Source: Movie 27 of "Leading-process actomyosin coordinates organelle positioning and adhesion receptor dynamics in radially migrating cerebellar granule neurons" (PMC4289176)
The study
The authors culture cerebellar granule neurons from postnatal day 7 C57BL6 mice with a small fraction of glia, and film them migrating along glial fibres. They test what the actomyosin cytoskeleton does in organelle positioning and in cell-cell adhesion during migration.

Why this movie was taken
It belongs to the description of adhesion receptors in untreated migrating neurons, before any drug is used. The neuron expresses Cadm3-pHluorin (green), an immunoglobulin superfamily adhesion molecule found at neuron-neuron and neuron-glia contacts; pHluorin fluoresces only at neutral pH, so it reports receptor at the cell surface. RFP-Lifeact (red) labels F-actin, which the authors call dynamic F-actin. Single merged panel, spinning-disk confocal, one image every 3 min for 1 h 45 min; the printed clock (h:min:s) runs from 00:40:26 to 02:25:28. Scale bar 10 µm.

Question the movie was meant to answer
Where is surface Cadm3 in a migrating neuron, how does its distribution relate to F-actin, and does it change over time?

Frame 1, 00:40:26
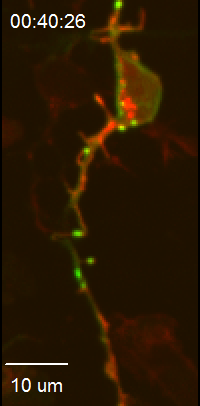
A cerebellar granule neuron migrates by extending a leading process along a glial fibre, then moving its soma into that process in steps. In earlier work on these cells, actomyosin in the proximal leading process, just ahead of the soma, helped pull the centrosome and nucleus forward. Traction also requires adhesion, and receptors such as Cadm3 must hold the neuron to its neighbours yet let the soma advance. The movie asks how surface Cadm3 is arranged relative to F-actin, and whether that arrangement changes as the cell moves.

Here the neuron is polarised. Lifeact is strongest in clumps on one side of the soma and in the neck of the longer process, the likely leading process, although one frame cannot give direction. Fine actin-rich side branches there suggest active protrusion. Surface Cadm3 thinly outlines the soma and collects in discrete puncta: two at the soma–process junction, others spaced along the process. Several puncta lie beside the actin-rich neck or in actin-poor stretches, so receptor and F-actin overlap only partly. The puncta may be adhesive contacts, but recently exocytosed receptor could look similar. The glial fibre is unlabelled, and fainter Lifeact-positive neighbours could be contact partners.

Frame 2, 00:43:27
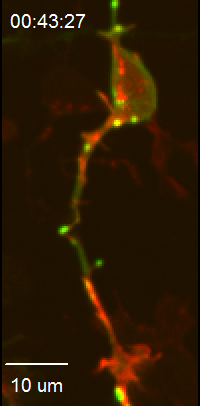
The neuron has rapidly remodelled actin far along the presumed leading process while its soma has barely moved. Within three minutes, a slender swelling has spread into a Lifeact-rich, ruffled expansion about 10 µm wide, and a dense actin streak fills the shaft between it and the bend. Because the process continues beyond the ruffle, this is not clearly its tip. It may be a growth-cone-like actin wave or local Arp2/3-driven protrusion, although some of the ruffle could belong to the dim neighbour. Near the soma, several side branches have shortened, consistent with rapid turnover.

Surface Cadm3 is sparse within the new ruffle, but one of the brightest Cadm3 clusters in the cell, about 3 µm long and overlapping Lifeact, now sits just beyond it. Protrusion therefore does not spread receptor through the ruffle, yet a large cluster can form or arrive at its outer edge. The soma–process junction puncta persist, probably as relatively stable contacts. Elsewhere the pattern shifts: the punctum at the bend moves about 2 µm sideways with the process, and the distal pair is no longer distinct, with some Cadm3 now overlapping the start of the actin streak. Sliding, fusion or endocytosis could explain that loss.

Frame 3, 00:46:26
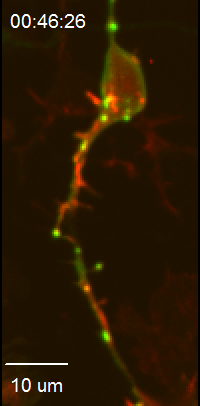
The neuron's distal actin expansion does not hold its position. Its ruffle has gone within three minutes, leaving a thin shaft, while Lifeact is now strong about 6 µm farther out, at the frame edge. An actin wave or growth-cone-like structure advancing outward would fit, but so would collapse plus separate protrusion. The bright Cadm3 cluster that lay just beyond the ruffle is no longer there; a bright punctum now sits on the shaft about 9 µm nearer the soma, with another at the frame edge. The cluster may have moved out with the expansion, slid somaward, or dispersed while new receptor clustered.

Nearer the soma, F-actin increases in the proximal process, with new side branches toward the bend. Inside the soma, the long Lifeact streak has become a compact patch near the process, with surface Cadm3 gathering beside and partly over it. This may be actin assembling where traction is applied, but the soma has only shifted sideways by about 1.5 µm. Its two junctional puncta persist, moving with it and slightly apart, whereas the neck punctum barely moves. Receptor clusters therefore outlast the surrounding actin structures without being fixed in place.

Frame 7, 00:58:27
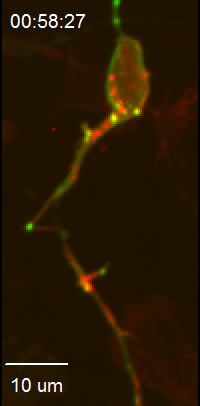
The neuron keeps remodelling actin without advancing its soma over these 12 minutes: the cell body moves about 1.5 µm sideways and, if anything, slightly away from the presumed leading process. Most proximal side branches retract. Lifeact clears from much of the shaft, then returns in patches, now strong in the neck and at the base of the distal side branch. The actin expansion at the frame edge lasts until about 00:52 and then gives way to a narrow streak. The compact somal patch elongates toward the process mouth and then breaks into smaller foci, so it has not yet produced a visible forward pull.

Surface Cadm3 behaves differently from site to site. The junction pair persists and moves with the soma. Extra puncta form in the neck and end as a cluster at a short side spur, perhaps by merging. The punctum at the bend shifts about 4.5 µm outward at the meeting point of two thin strands, as if tethered to a moving, unlabelled partner. A faint direct shaft still runs past it, so the sharp corner is probably a lateral loop and not the main process bending. The distal punctum travels outward at roughly 0.5 µm/min while dimming, which suggests mobile receptor undergoing dispersal or endocytosis rather than a fixed contact.

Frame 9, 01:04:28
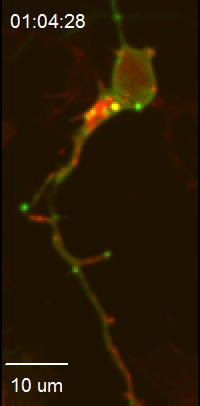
The neuron now gathers F-actin in the neck just ahead of the soma, which swells to roughly twice its former width and grows fine protrusions. The somal Lifeact foci largely disappear as this happens, probably through local assembly or flow out of the soma. The soma shortens and rounds: its rear comes forward about 1.5 µm, while its front does not advance. The leading process, with its Cadm3 puncta, is drawn back some 3 µm, suggesting contraction between the two that has not yet become net translocation.

The junction puncta now differ: the one beside the neck brightens and overlaps Lifeact, whereas its partner remains actin-poor. The neck cluster also moves somaward into the actin-rich swelling, so actin flow may concentrate receptor there. Farther out, Cadm3 persists after the actin hub disperses and at the tip of a lengthening side branch.

The faint direct shaft remains visible beside the lateral strands, whose Cadm3 punctum moves back with the rest of the process.

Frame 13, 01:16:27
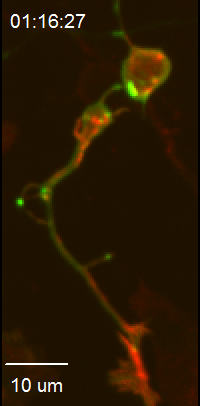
The soma and the actin-rich neck swelling have come apart instead of converging. Contact first broadens, as Cadm3 gathers at the interface and Lifeact breaks into foci in the swelling. A gap then opens as the soma moves about 2.5 µm sideways and rounds up, bridged by two thin strands. Now about 5 µm wide, it is spanned by a Cadm3-bearing strand nearly reaching the soma, while the Lifeact-bearing one ends free. Tension, or a failed pull, probably stretched the neck into tethers: the Cadm3 outline ran without a break from soma to process before the gap opened. The swelling could instead be the growth cone of another neuron touching this soma, so continuity is likely rather than proven.

The junction punctum beside the neck has grown into a plaque just under 3 µm long, kept on the soma side, moving with the soma and largely lacking Lifeact. Surface receptor thus persists after visible separation, perhaps by clustering or exocytosis, or by adhesion to an unlabelled cell. Its partner is no longer discrete once the lower strand detaches; Cadm3 there now lines the soma's lower edge beside the plaque. A Lifeact focus appears at the soma's far rear corner. Distally, a ruffled actin expansion reforms with little Cadm3, again separating protrusion from receptor clustering.

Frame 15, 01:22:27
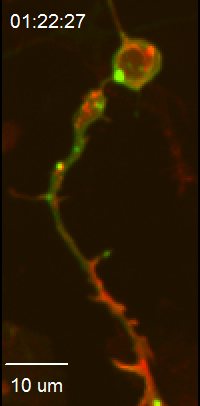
The soma, its tether and the actin-rich swelling now move as a mechanically linked unit. The soma shifts about 2 µm away from the presumed leading process and the swelling follows, narrowing the gap slightly to roughly 4 µm. A thin strand, briefly beaded with Cadm3, visibly reaches the Cadm3 plaque, which has compacted to about 2 µm. This favours a receptor-rich attachment site under tension, but cannot separate a stretched neck from another cell's contact. Lifeact stays largely outside the plaque, strongest at the soma's far rear corner.

The bend's lateral loop comes apart: its outer Cadm3 punctum is drawn inward and then lost, while a punctum already at the base of its strand brightens to become the Lifeact-overlapping one on the shaft, probably by merging with it. An actin-bearing spike remains. By contrast, the more distal side branch's Cadm3 tip barely moves as the shaft approaches it, suggesting a contact that resists local movement.

Distally, the ruffle disperses; within the last three minutes, Lifeact fills the shaft back to that branch, raising short protrusions, probably a burst of local polymerisation or a somaward actin wave. Cadm3 does not follow this spread, though one bright punctum appears at its far end.

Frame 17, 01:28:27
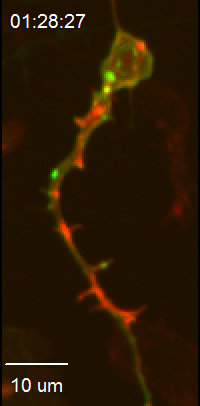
The soma and the process now rejoin, mostly within the first three minutes. The soma moves about 1.5 µm sideways and draws out toward the process, turning pear-shaped, while the swelling narrows into a tapered neck and the tether thickens into a short bridge. The Cadm3 plaque appears to divide: one part stays in the soma, the other sits in the bridge overlapping Lifeact, although new delivery or clustering is possible. A receptor-rich link that survived stretching and re-engages actin fits a clutch-like adhesion, but a stretched neck and another cell's contact remain hard to tell apart.

F-actin redistributes somaward. It clears from the distal shaft, leaving faint Cadm3, and new foci appear in the mid-process and neck, through a travelling wave or separate local assembly. At the bend the spike retracts, and the nearby Cadm3 punctum loses its Lifeact overlap yet brightens.

The side branch's Cadm3 tip, steady until now, shifts about 1.7 µm outward with the shaft, so the contact there resists movement without being rigidly fixed.

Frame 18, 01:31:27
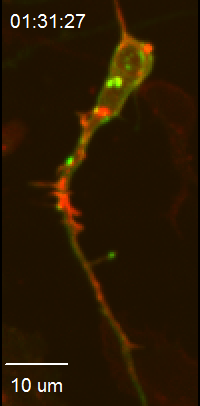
The soma and neck now form one elongated body: the narrow bridge has widened to roughly 4 µm, with a smooth Cadm3 outline running down both sides. This favours the earlier idea of a stretched neck reopening and filling with cytoplasm, although two overlapping cells remain possible. The soma's rear comes forward by less than 1 µm, and the dim rounded region that is probably the nucleus stays back, so this is dilation ahead of the nucleus more than completed translocation. The neck's Lifeact patch holds position at the front of the dilation, where traction could act, while F-actin rises in the trailing process.

Cadm3 now forms two adjacent puncta across the middle of the body, so the plaque persists without obvious local Lifeact.

Along the process, F-actin disperses distally and builds an 8 µm hub at the bend, with spikes on both sides. One Cadm3 punctum shifts about 3 µm somaward, outside the hub; the side branch's Cadm3 tip persists as its Lifeact fades.

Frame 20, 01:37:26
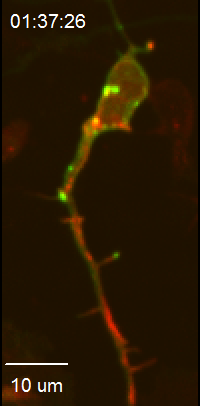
The soma now makes its clearest forward step towards the presumed leading process. Its front broadens and advances about 2 µm, and then, mostly in the last three minutes, its rear retracts, about 3 µm in all. The trailing process loses most of its Lifeact but stays as a thin, Cadm3-bearing strand. The actin focus that had sat on the soma's rear corner stays within about 2 µm of its place as the rear pulls away, and is left as a knob on a thread: an attachment point or a retraction remnant. Lifeact at the front splits between the neck corner, where it overlaps a Cadm3 punctum, and the opposite edge, which fits traction ahead of the cell body; rear contraction could also contribute. The nucleus is no longer distinct, so its translocation is unconfirmed.

The Cadm3 plaque travels forward only about 1.2 µm, less than half as far as the rear, so it is carried with the soma but lags it. At the bend, the actin hub disperses as one Cadm3 punctum brightens, through merging or delivery. Successive actin bursts appear farther out, suggesting an outward wave, yet the side branch's Cadm3 tip barely moves as Lifeact surges and fades at its base.

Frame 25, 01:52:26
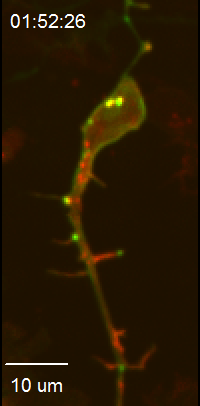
The soma keeps advancing along the leading process, in two steps about six minutes apart (near 01:43 and 01:49) rather than a glide. Its rear comes forward nearly 4 µm and its front tapers into the neck. Lifeact clears from the soma's far front corner, and foci concentrate farther down the neck, fitting traction from the proximal process; the nucleus remains indistinct. The Cadm3 plaque moves forward about 2 µm, half as far, and partly gains Lifeact, so the soma slides forward past it while its actin coupling changes.

The Cadm3 punctum at the neck corner behaves more like a fixed contact. From about 01:43 it stays within 0.5 µm of one spot and loses most of its Lifeact overlap, while the soma moves on until the punctum lies on its flank.

Behind, the knob stays put as the trailing process is drawn taut and kinks at it, which suggests an attachment.

Ahead, the bend's punctum shifts only about 1 µm. As it briefly dims at 01:46, further puncta appear just beyond it, and one then moves outward at about 0.5–1 µm/min; receptor may have split off or slipped past. The side branch's tip holds nearly still as its shaft lengthens and fills with Lifeact. Distal actin bursts rise and fade within minutes, so Cadm3 includes mobile and near-stationary clusters that outlast them.

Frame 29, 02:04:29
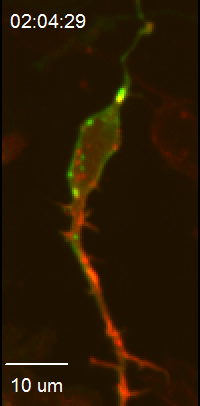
The soma now completes a clear translocation, gliding past a Cadm3 contact on its flank. The cell body squeezes forward, filling the former neck about 6–7 µm ahead, most abruptly around 01:58; its rear follows steadily, about 5 µm overall, and its narrow tail withdraws in the last three minutes. A granule neuron's nucleus nearly fills the soma, so it has probably moved too. The flank punctum, which lay at the neck corner at 01:37, stays within about 0.5 µm of one place throughout, and so ends near the soma's rear with little Lifeact. That is how a contact to something outside the cell would behave.

The plaque also holds position until the tail withdraws, then lies at the base of the trailing process, having slipped back about 1.5 µm. The knob slides backward too, so that attachment yields; tension or recoil in the trailing process could pull both.

Ahead, the bend's Cadm3 punctum stays nearly in place until the soma front reaches it, another contact being climbed past. The next spreads into a streak and dims, while the side-branch cluster disappears as its branch retracts.

Lifeact gathers in the new neck, fitting traction there, then fills the leading process without matching Cadm3 enrichment.

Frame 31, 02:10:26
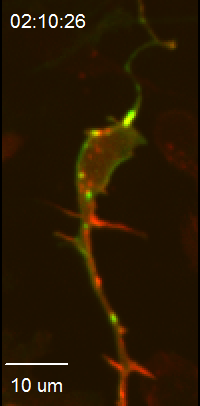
The neuron's rear keeps closing up behind the translocated soma while its front stalls. The rear comes forward about 2 µm, slightly more in the last three minutes, but the front punctum shifts mainly sideways, so the cell body shortens and broadens. Lifeact lines the rear edge at the end, fitting rear contraction alongside traction from ahead. The flank punctum that had stayed in place now marks the rear corner; it overlaps this Lifeact and is drawn about 2 µm forward and inward, so the contact has slipped or released.

The Cadm3 plaque stretches to almost 4 µm, then compacts as it follows the soma nearly 4 µm, partly sideways, so it is still mechanically linked to the cell body. Behind it, the trailing process curves instead of lying taut, perhaps slack or locally held at its bends.

About 5 µm ahead of the soma front, another punctum shifts roughly 2 µm, partly somaward, as the shaft moves. Nearby, long actin spikes extend within three minutes, while Cadm3 lies mainly at a spike's base and along one side of the shaft. Farther out, an actin hub forms and disperses, and Cadm3 just behind it becomes a bright, actin-poor punctum, probably through reclustering or delivery.

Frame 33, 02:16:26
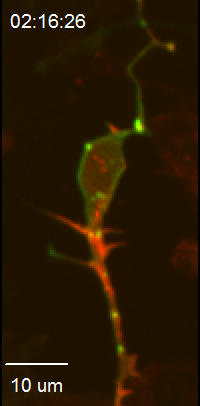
The soma resumes its forward movement, tapering into the process as F-actin concentrates just ahead. Its rear corner advances about 2 µm over both intervals even though the Lifeact lining the rear edge has largely cleared. This favours traction from the proximal process for this step, although Lifeact does not report myosin force. Lifeact foci enter the tapering front, and the neck beyond thickens after a brief ruffle. The rear-corner Cadm3 punctum now moves with the cell.

The Cadm3 plaque briefly overlaps Lifeact, then loses it as the rear flank withdraws, leaving the plaque on a thin membrane tether. It still moves about 2 µm, forward and sideways in similar measure and almost all in the last three minutes, while the trailing process straightens and its knob barely shifts. That looks like renewed tension on an attachment that yields slowly.

Ahead, the soma-front punctum breaks up into a loose cluster, while two puncta in the neck now overlap Lifeact. A Lifeact-rich side spike gives way, via a Cadm3-rimmed sheet, to a roughly 7 µm branch with an actin-poor, Cadm3-bearing tip, perhaps a new contact.

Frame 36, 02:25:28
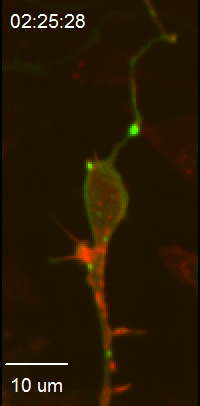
The soma keeps translocating while its Cadm3 plaque lags. The rear body advances about 4 µm over all three intervals, at a steady 0.4–0.5 µm/min, its corner punctum about 3 µm, and the opposite rear flank narrows into a thin tether that roughly doubles to 6 µm. The plaque stays within about 1 µm of its starting point, bright, compact and losing its remaining Lifeact. It is therefore less tightly coupled to the soma than at 02:10, probably held by the trailing process or an unlabelled partner.

Ahead, the soma's front fills and widens the neck. F-actin spreads out, then in the last three minutes gathers in a hub roughly 3 µm wide where two side branches' bases have converged. A Cadm3 punctum sits at its edge and has probably moved outward ahead of the soma, while a more distal one barely moves. The side branch's Cadm3 tip fades, weakening the case for a new contact there.

Across the movie, surface Cadm3 outlines the soma and forms clusters that only partly overlap faster-changing F-actin. Some clusters are mobile, others stay put while the soma passes them and are released or dragged later; their adhesive role remains inferred.

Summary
A granule neuron migrates by extending a leading process and pulling its soma into it in steps. Force must be paired with adhesion that holds yet lets go. From 00:40 to about 01:28 this neuron remodelled its process without advancing: Lifeact bursts rose and faded within minutes, and F-actin gathered in the neck at 01:04. Around 01:16–01:22 soma and neck were joined only by thin strands, probably a stretched neck. They rejoined at 01:28, and the connection widened at 01:31. The soma then moved roughly 20 µm along the process in under an hour, in distinct steps until about 01:49 and more evenly, at about 0.4–0.5 µm/min, afterwards. Lifeact usually concentrated ahead of the soma, fitting traction there, and briefly lined the rear at 02:10. Surface Cadm3 outlined the soma and formed puncta. Some puncta stayed in place as the soma slid past them, and a plaque at the soma's front ended up behind it, on a trailing tether. Force, glial contact and nuclear movement were not seen directly.

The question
The movie answers the question largely for this one cell. Surface Cadm3 thinly outlines the soma and processes and clusters at the soma–process junction, along the leading process and on side branches (00:40, 01:04). Overlap with Lifeact is partial and changing: puncta on the processes sit on somewhat more Lifeact than the processes in general, but over a third lie where it is below the median. Overlap is strong at the neck junction at 01:04 and 01:37 and in the bridge at 01:28, but slight in the final plaque at 02:25. Many distal F-actin surges lack matching Cadm3 (02:04), although a bright cluster sat just beyond the ruffle at 00:43. The distribution changes in two ways. Clusters move, brighten, split or vanish. Others hold still while the cell moves: a neck-corner punctum stayed within about 0.5 µm from 01:43 to 02:04, passing from the soma's front to its rear and losing Lifeact, before being drawn forward. One neuron, unlabelled partners and three-minute sampling leave adhesion, causation and cluster identity unproven.

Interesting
1. The soma passes its own Cadm3 clusters. A neck-corner punctum and the bend's punctum barely move while the soma advances over them, and a side-branch tip stays within about 2 µm from 01:01 to 01:58. The plaque advances less than half as far as the soma's rear from 01:31 to 02:04, is dragged along until 02:16, then lags on a tether. These could be contacts that form in front, hold, and slip or release at the rear. I am confident of the positions, moderately sure that each is one cluster throughout. Photoconvertible Cadm3, labelled glia and faster imaging would test it.

2. The soma–neck link thins to strands by 01:16, then widens before the main advance. A neck may narrow under tension and refill. Another cell's contact could look similar at that moment, but the outline is continuous before and after, and the soma later moves into this same process. My confidence in a stretched neck is moderate to high. A sparse membrane label with a nuclear marker, imaged in three dimensions, would decide.

3. F-actin hubs repeatedly appear along the leading process, and some seem to travel outward, mostly with little Cadm3. In cultured hippocampal neurons, growth-cone-like actin waves move outward at 2–3 µm/min and widen the shaft (PMC4805541); at three-minute sampling these hubs could be the same or separate local bursts. I am confident they are transient, unsure that they propagate. Kymographs from faster imaging, with acute Arp2/3 inhibition, would test this.

